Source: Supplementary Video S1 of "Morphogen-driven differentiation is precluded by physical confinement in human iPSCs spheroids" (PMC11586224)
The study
The authors make 3D spheroids from human induced pluripotent stem cells (line Hoik_1) and compare their shape and germ-layer markers in different media, either free-floating or encapsulated in synthetic PEG-peptide hydrogels.

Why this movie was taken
It belongs to the comparison of four media (E8, KSR with BMP4, E8 with BMP4, KSR alone) in free-floating culture. This one is E8, the self-renewal medium, without BMP4. Single cells (750 per well) were seeded in low-attachment V-bottom wells with ROCK inhibitor and left 48 h to form a spheroid before the medium was replaced. Single panel, brightfield, no fluorescent marker, 10x objective. The methods give one image per hour for 96 h; the file has 95 frames, so probably about 1 h per frame. No clock or scale bar is visible in the frames supplied.

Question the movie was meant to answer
How do the size and outline of a free-floating spheroid behave over time in this medium?

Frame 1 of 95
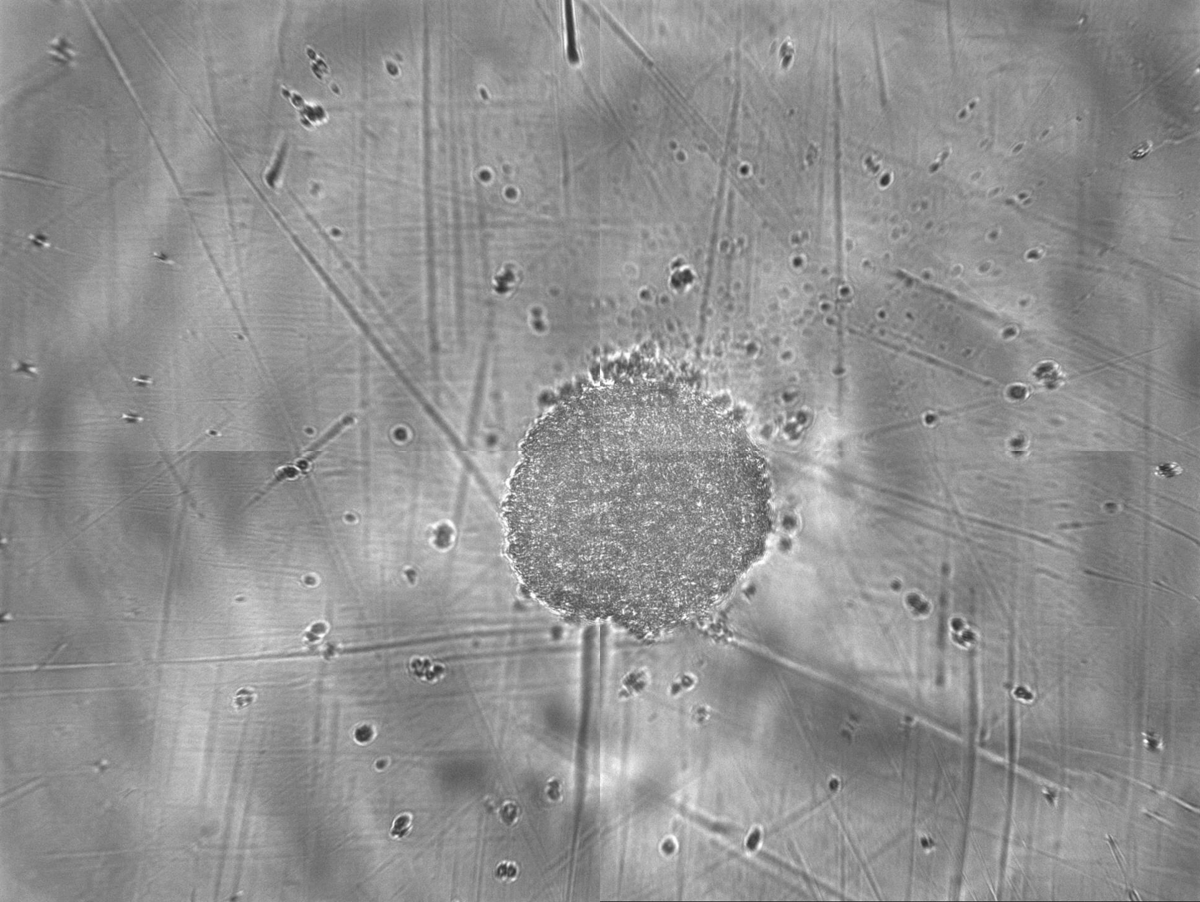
Human induced pluripotent stem cells have gathered into a single spheroid held together by cell–cell adhesion. In pluripotent cells generally, E-cadherin joins neighbours and links to contractile actomyosin, which pulls loose cells into a rounded mass and minimises its free surface. Dissociated cells are prone to myosin-driven blebbing and death, so ROCK inhibitor was supplied while the 750 seeded cells found each other at the bottom of the V-shaped well. E8 supplies FGF2, TGFβ and insulin, which sustain self-renewal and proliferation; without added BMP4, there is no imposed differentiation cue. The film therefore asks whether growth alone keeps the spheroid round as it enlarges, or whether its outline changes.

Aggregation is already well advanced: the spheroid is nearly circular, dense enough that individual cells cannot be resolved inside, and has no visible cavity, though brightfield through this thickness could hide a small one. The surface is not yet smooth. Individual rounded cells make the margin scalloped, and a looser fringe clings to one side, with a small clump on the opposite side. These are probably cells incompletely integrated or being shed. Scattered round bodies and small clusters in the well are probably cells that never joined, many likely dead or dying, but without a viability marker that remains a guess.

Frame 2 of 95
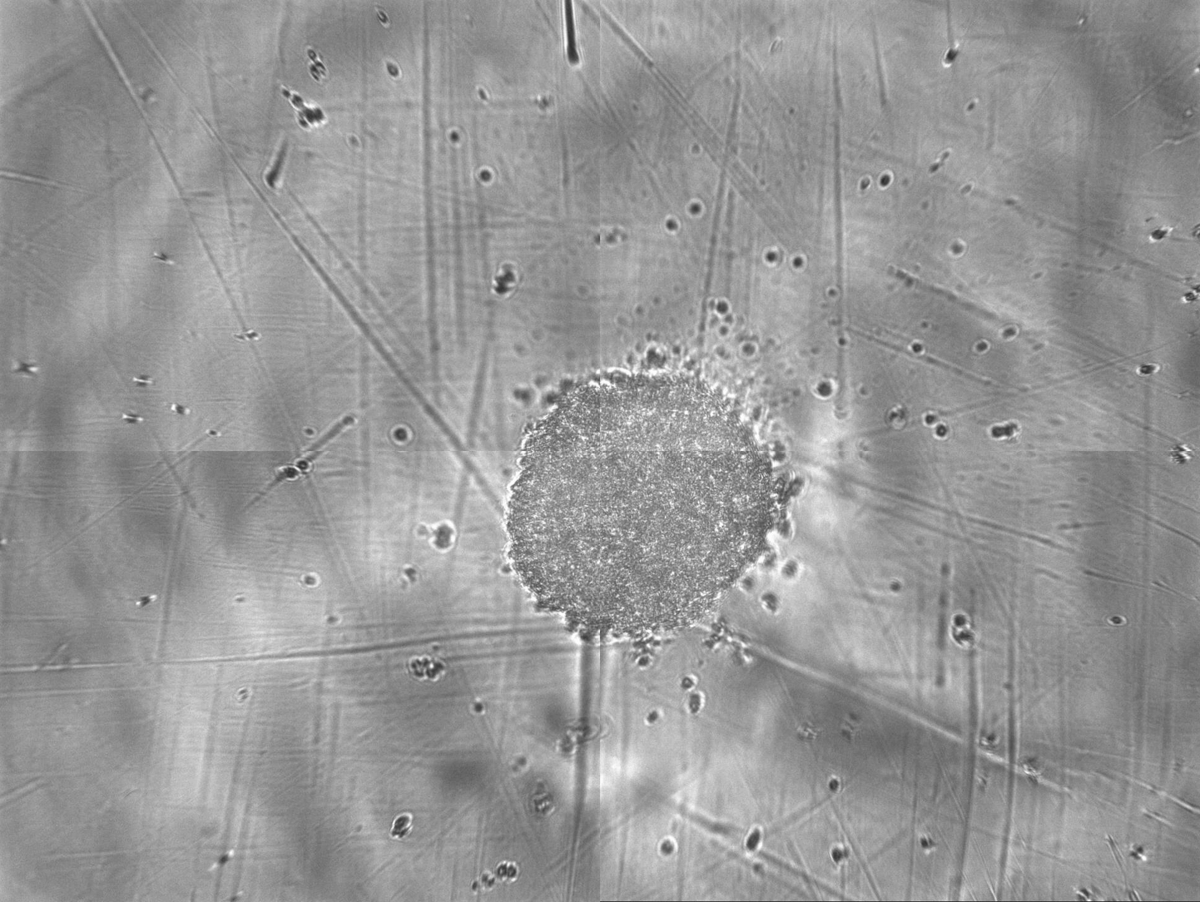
The spheroid's compact body holds its size and round outline, while the loosely attached cells at its edge rearrange. If frames are about an hour apart, this is as expected: human pluripotent cells typically take most of a day to divide, so one interval adds few cells, and the slight difference in outline is too small to count as growth.

The thick fringe seen earlier on one side has thinned, while more rounded cells now sit along the neighbouring flank and around the small clump opposite. The fringe cells are therefore weakly held, unlike the cohesive core. They may be rolling over the surface, detaching, or arriving as loose cells settle down the sloping well; a small rotation of the whole spheroid could also carry them round. Many free bodies have moved while others stayed exactly in place, so drift in the medium probably explains much of this without active migration.

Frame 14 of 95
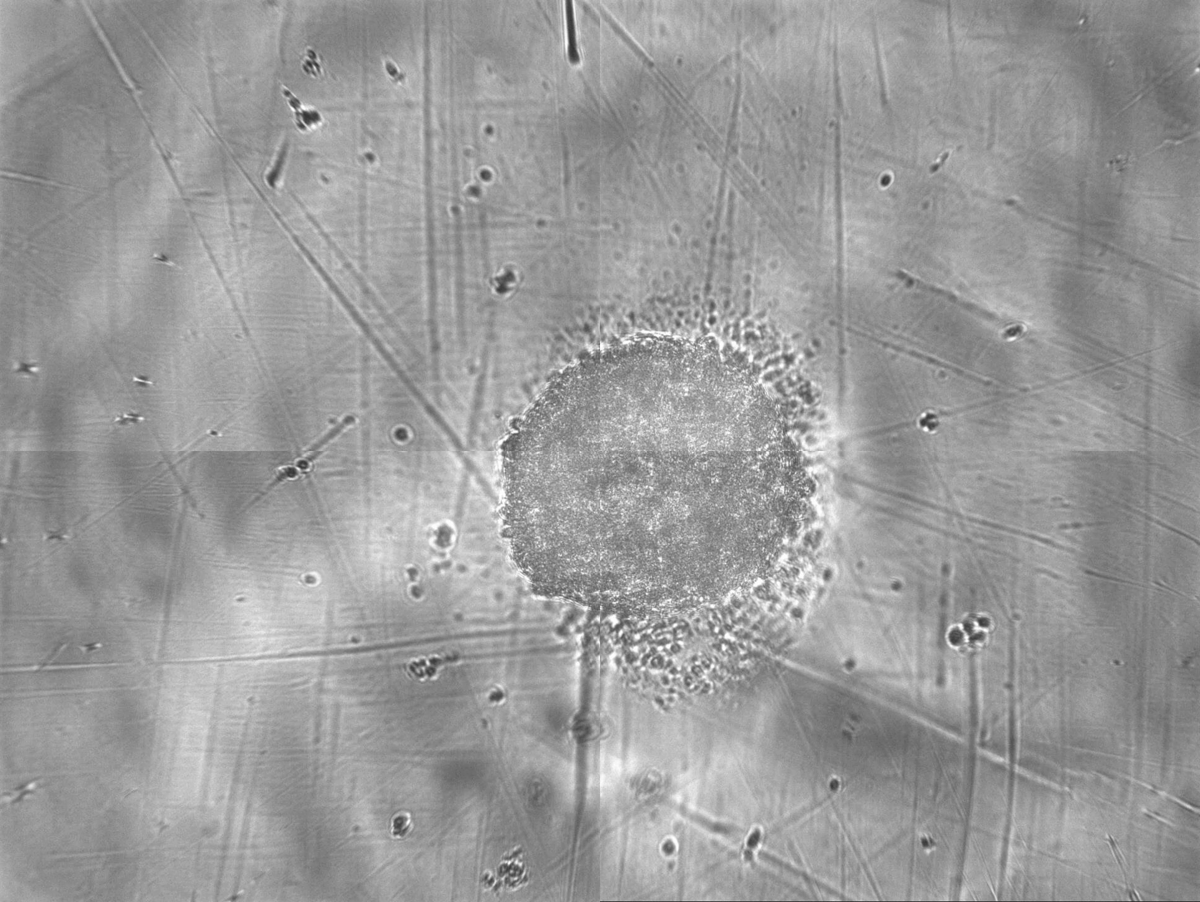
The spheroid is enlarging modestly while a collar of loose, rounded cells builds up around it. Its compact core becomes roughly 13% wider and 10% longer, adding about a quarter in projected area, so proliferation probably contributes, although flattening could also enlarge the profile. The core stays cohesive and near-round, with patchier internal contrast that may reflect uneven thickness or packing. It also shifts by about a tenth of its diameter away from the thickest part of the collar, as a body resting loosely in the well can.

The collar forms mostly by about frame 8, then changes little. It is asymmetric, leaving one flank nearly bare. Mobile free bodies stay about as numerous across the well until around frame 10, and only then fall to roughly a third by frame 14. The collar therefore assembles before the visible field thins, so cells sliding in from view are unlikely to be its only source: the spheroid is probably shedding cells, or loose cells keep arriving from higher in the well. Rotation alone, suggested earlier, cannot explain this net gain. Many of these cells are probably dying, since they stay rounded and do not visibly merge into the core, but brightfield cannot confirm death.

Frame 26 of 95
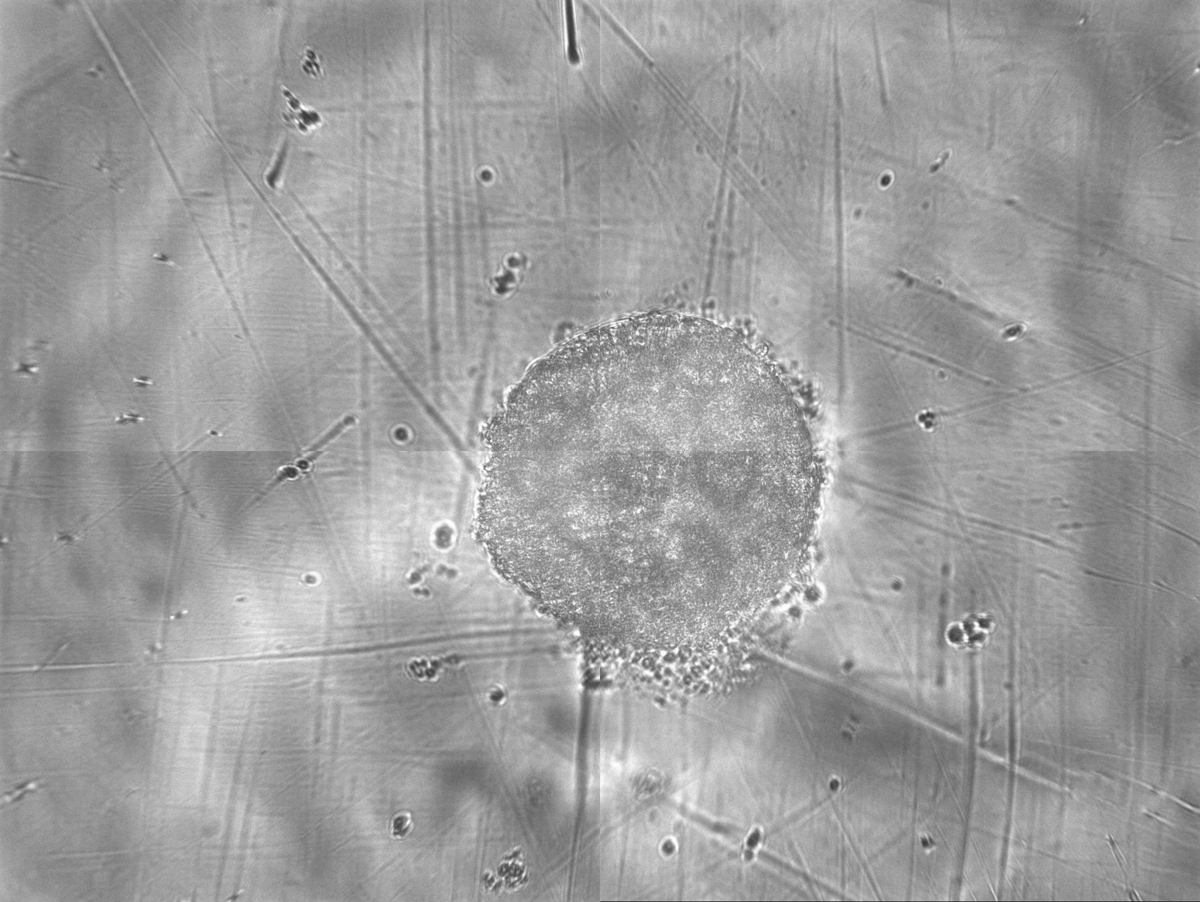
The spheroid keeps enlarging in every direction in the image plane and becomes rounder. Its compact core widens by roughly 14% and lengthens by about 20% along the previously shorter axis, gaining a little under 40% in projected area. The increase is gradual, and over a probable 12 hours it fits steady proliferation in E8. Growth along both axes makes simple reshaping within this plane less likely, although flattening against the well would also enlarge the profile. Cohesion and cortical tension probably keep the expanding edge circular.

The collar of loose cells thins steadily and persists mainly as a clump at one pole. Its outer limit barely moves while the core advances into it, and free bodies do not multiply in the surrounding well, so wholesale dispersal is unlikely. The spheroid is probably growing over these cells, hiding them, or reincorporating some; others may be disintegrating. Reincorporation would weaken my earlier guess that many were dying, but brightfield cannot separate these fates.

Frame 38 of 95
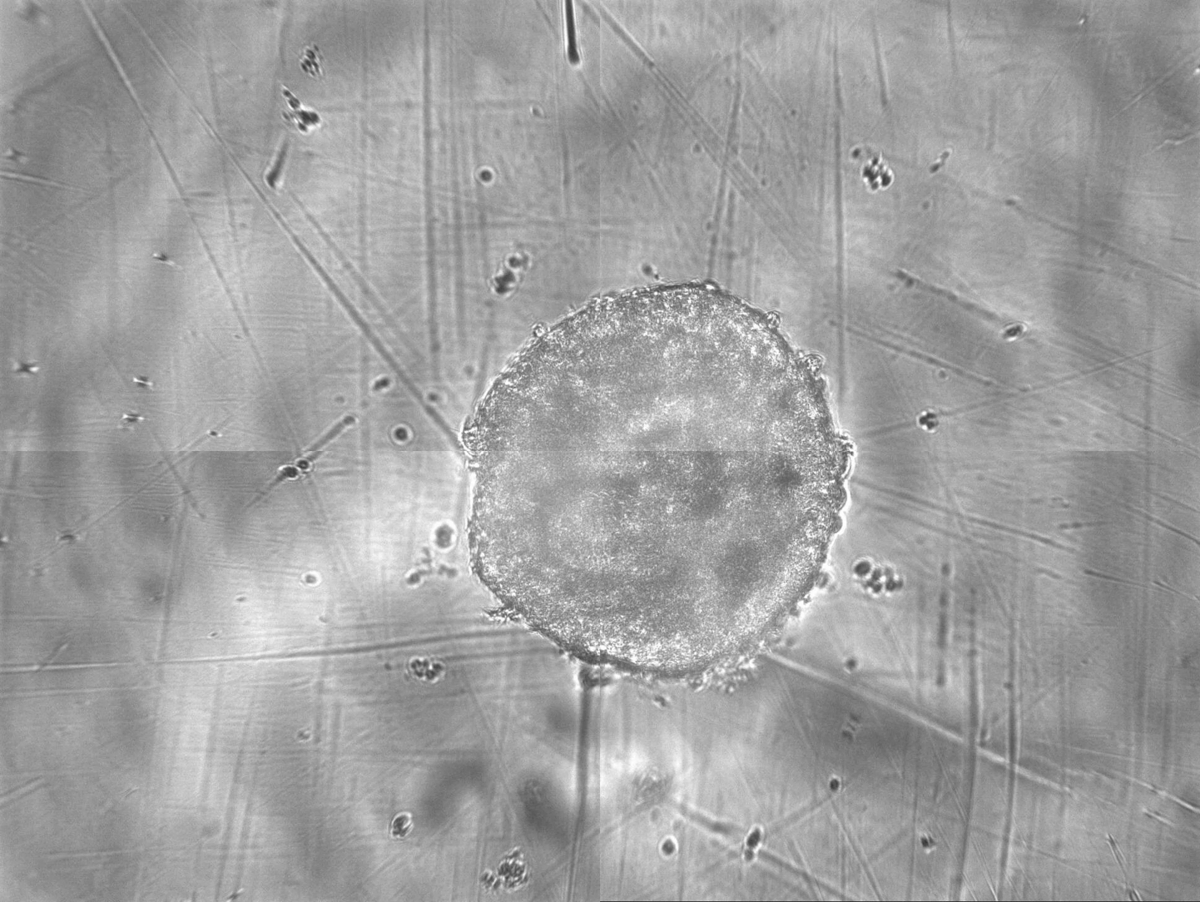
The spheroid keeps growing while its surface consolidates into a smoother, more continuous boundary. Its core gains roughly a quarter in projected area, widening by about 9% and lengthening by about 16%, and stays close to round. If it thickens in proportion, volume rises about 40% over the probable 12 hours, a rate plausible for dividing pluripotent cells. The percentage gain is smaller than before, but the absolute area added is similar.

The loose clump at one pole shrinks mainly before about frame 32, leaving a ragged remnant as the core edge advances through its position. Meanwhile clumps of loose cells shift in the well: between frames 27 and 28 one of about seven cells jumps toward the spheroid by nearly a third of its diameter, and another of about eight appears beyond the opposite flank by frame 30. The sudden jump suggests sliding or drift rather than crawling, and such movement could have carried off some of the clump at the pole, although single free bodies do not increase. Overgrowth, reincorporation or disintegration could account for the rest. A sharper border then appears around much of the spheroid, with only isolated rounded cells protruding. Surface cells may be tightening their junctions into an epithelium-like layer, but that is a guess. Darker interior patches may be thicker or denser regions; image stitching exaggerates some, and they do not establish a dying core.

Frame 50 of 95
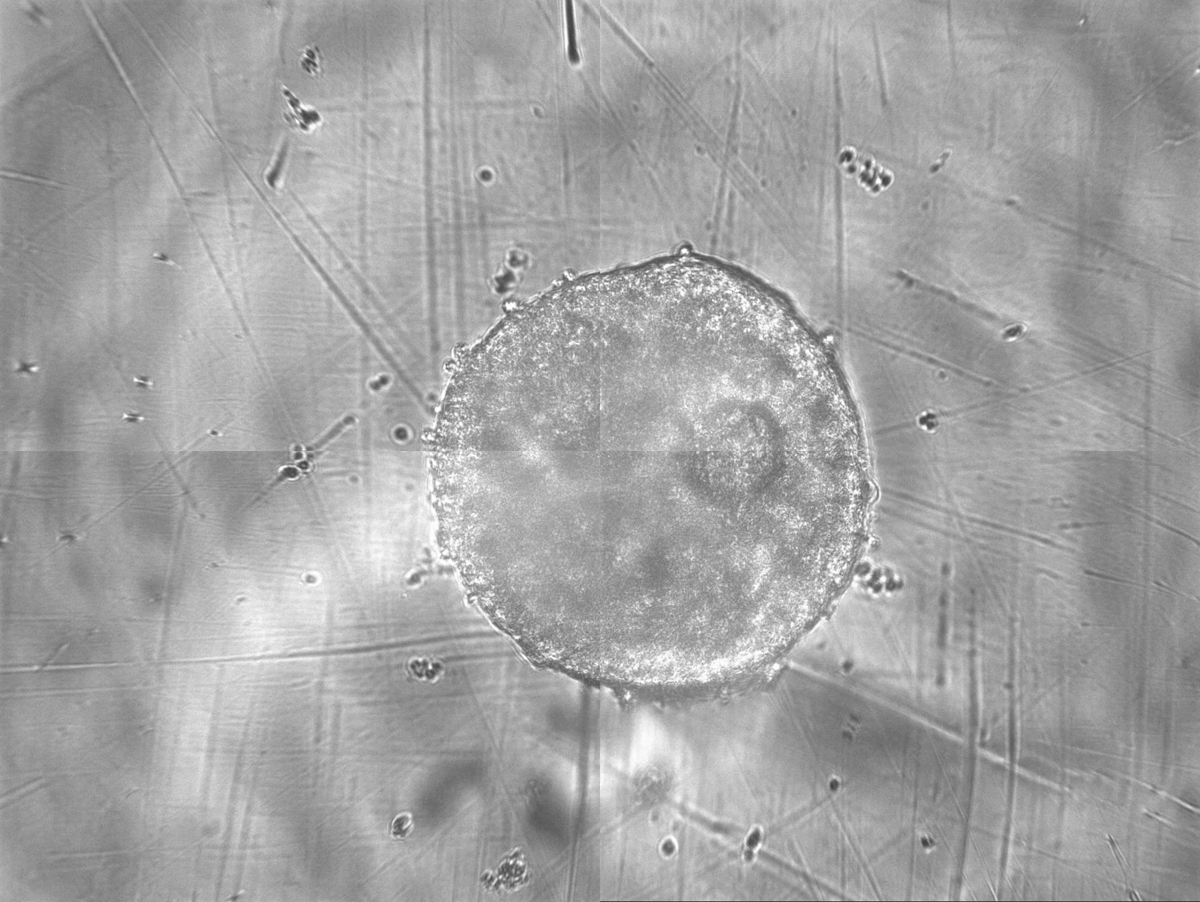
The spheroid keeps proliferating and stays nearly circular, with no sign that growth is slowing. Its diameter rises by about 15%, adding roughly 30% in projected area; if thickness keeps pace, volume rises about 50% over the probable 12 hours. The whole margin advances, though unevenly, while cell–cell adhesion and surface tension probably round out the new tissue.

The ragged remnant at one pole largely disappears and a continuous rim spans more of the boundary, which fits tighter surface-cell packing but does not prove epithelial polarity. A nearby free body is lost from view as the edge reaches it, supporting overgrowth or uptake of bystanders.

Inside, an off-centre ring about a fifth of the spheroid's width appears by about frame 42 and persists, so the tissue may be organising locally. In other work, human pluripotent cells can polarise around fluid-filled lumens, making a small cavity possible. A surface dimple, a fold or a focus effect could look the same, and brightfield cannot decide.

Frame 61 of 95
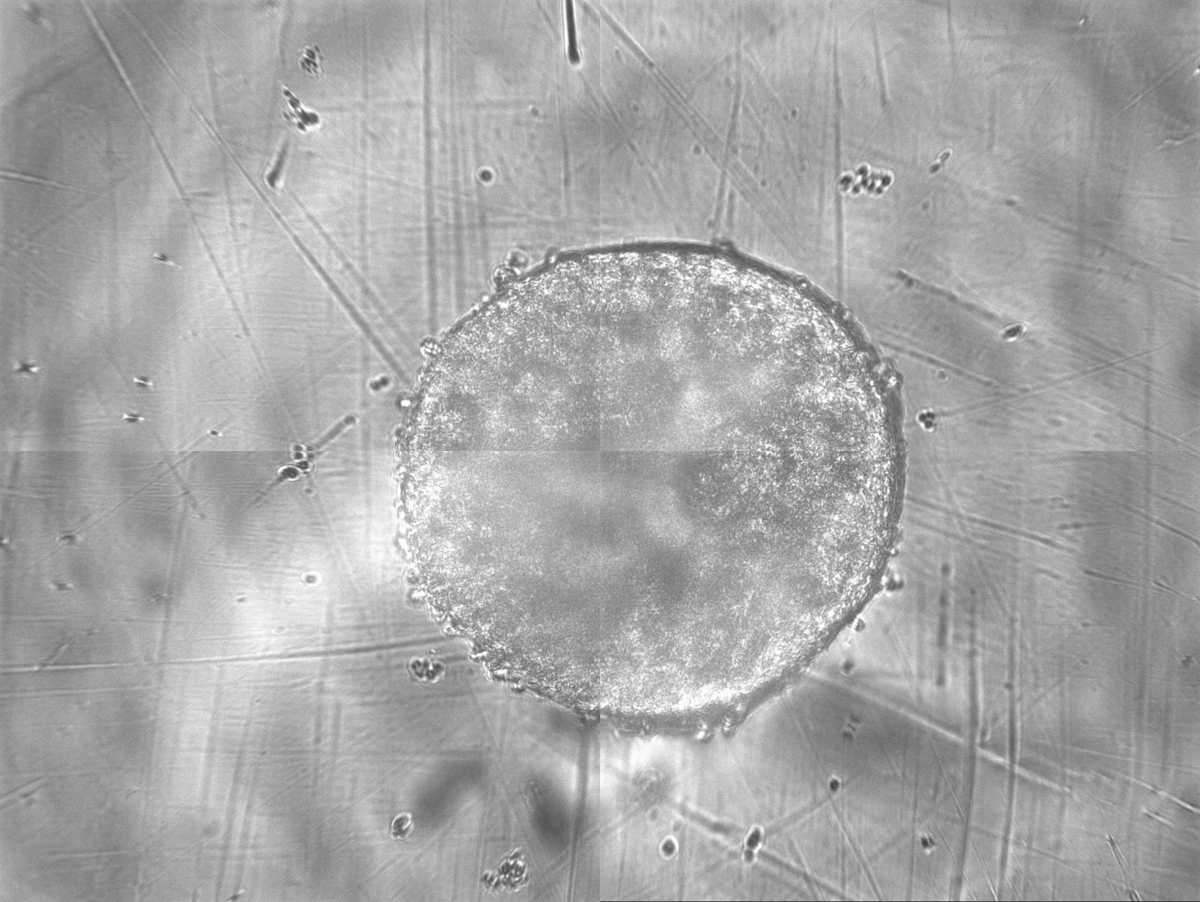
The spheroid keeps growing as one cohesive mass, still nearly round but now slightly broader along one axis. It widens by about 14% and lengthens by about 8%, gaining roughly 23% in projected area; if thickness keeps pace, volume rises by about a third over the probable 11 hours. That fits continued proliferation: the percentage gain is smaller than before, but the absolute area added is similar. The slight asymmetry may reflect uneven growth, contact with the well, or slow turning.

Small rounded cells still stud the margin, especially along one lower flank, so surface consolidation is incomplete; these may be extruded cells or ones being incorporated. The edge covers one nearby body and reaches two clumps that stay largely in place, which favours the spheroid growing over or against them.

The internal ring breaks into an arc by about frame 55, then into a diffuse dark patch. This weakens the case for a stable, expanding lumen and makes a transient surface fold or focus effect more likely, although overlying tissue could hide a cavity.

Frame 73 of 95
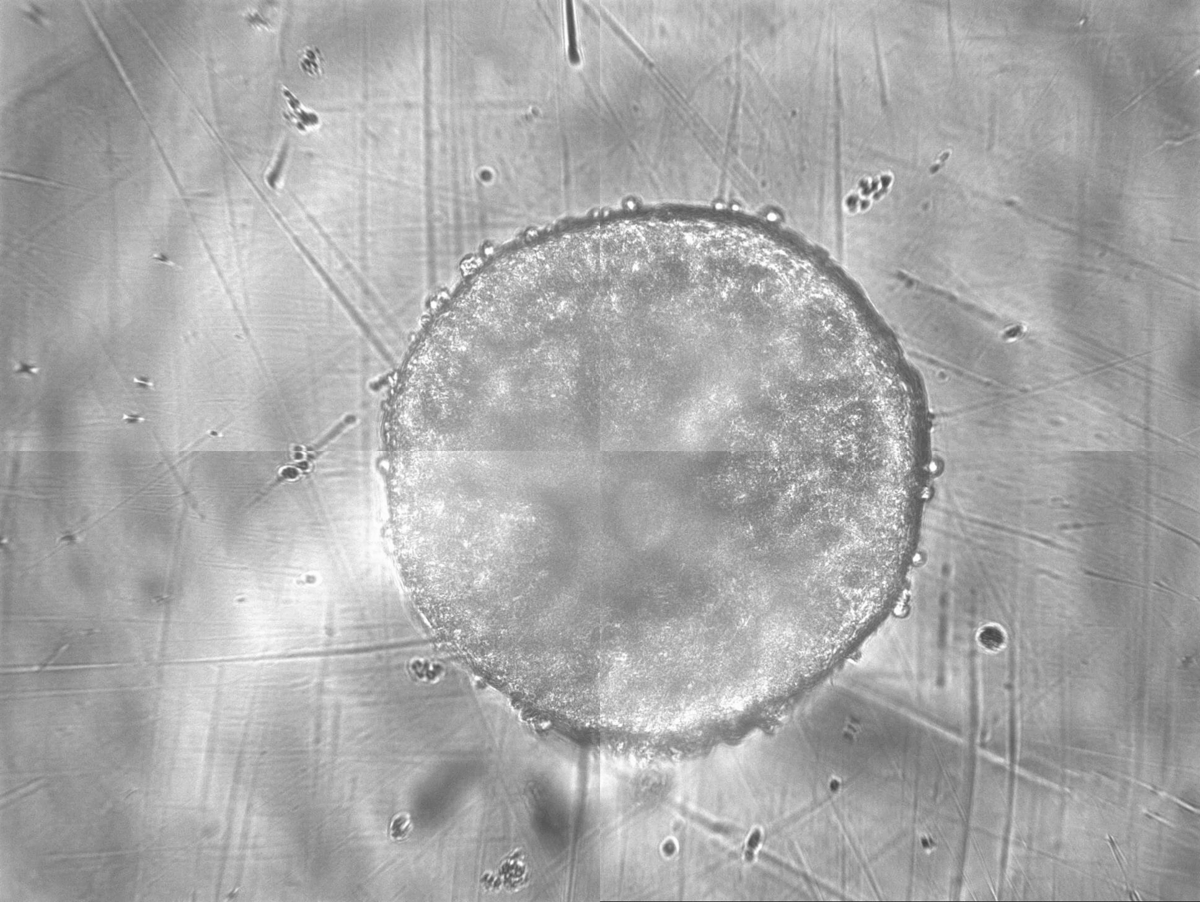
The spheroid keeps growing and becomes almost perfectly circular again. It widens by about 8% and lengthens by about 12%, adding roughly a fifth in projected area, so the slight broadening seen earlier was temporary. Cell–cell adhesion and surface tension probably even out local differences in growth. The absolute area added is similar to before, but the percentage gain keeps falling. If thickness keeps pace, volume rises by about a third over the probable 12 hours, consistent with continued proliferation but perhaps with slower relative growth. Poorer nutrient supply to deep cells is one possibility; flattening could also affect the estimate.

The free-floating spheroid also turns as one body: its outer tissue rocks by a few degrees either way, then swings about 10° between frames 72 and 73, showing that it is not anchored to the well. A continuous rim bounds most of the tissue, yet rounded cells still stud it individually without rebuilding a collar. The margin meets free bodies on both flanks. A large round body appears nearby by about frame 69, either shed or newly settled.

A pale, round, off-centre patch becomes clearer around frames 69–71. It keeps a lumen possible, but its nearly fixed position and lack of clear enlargement also fit an optical effect of the well.

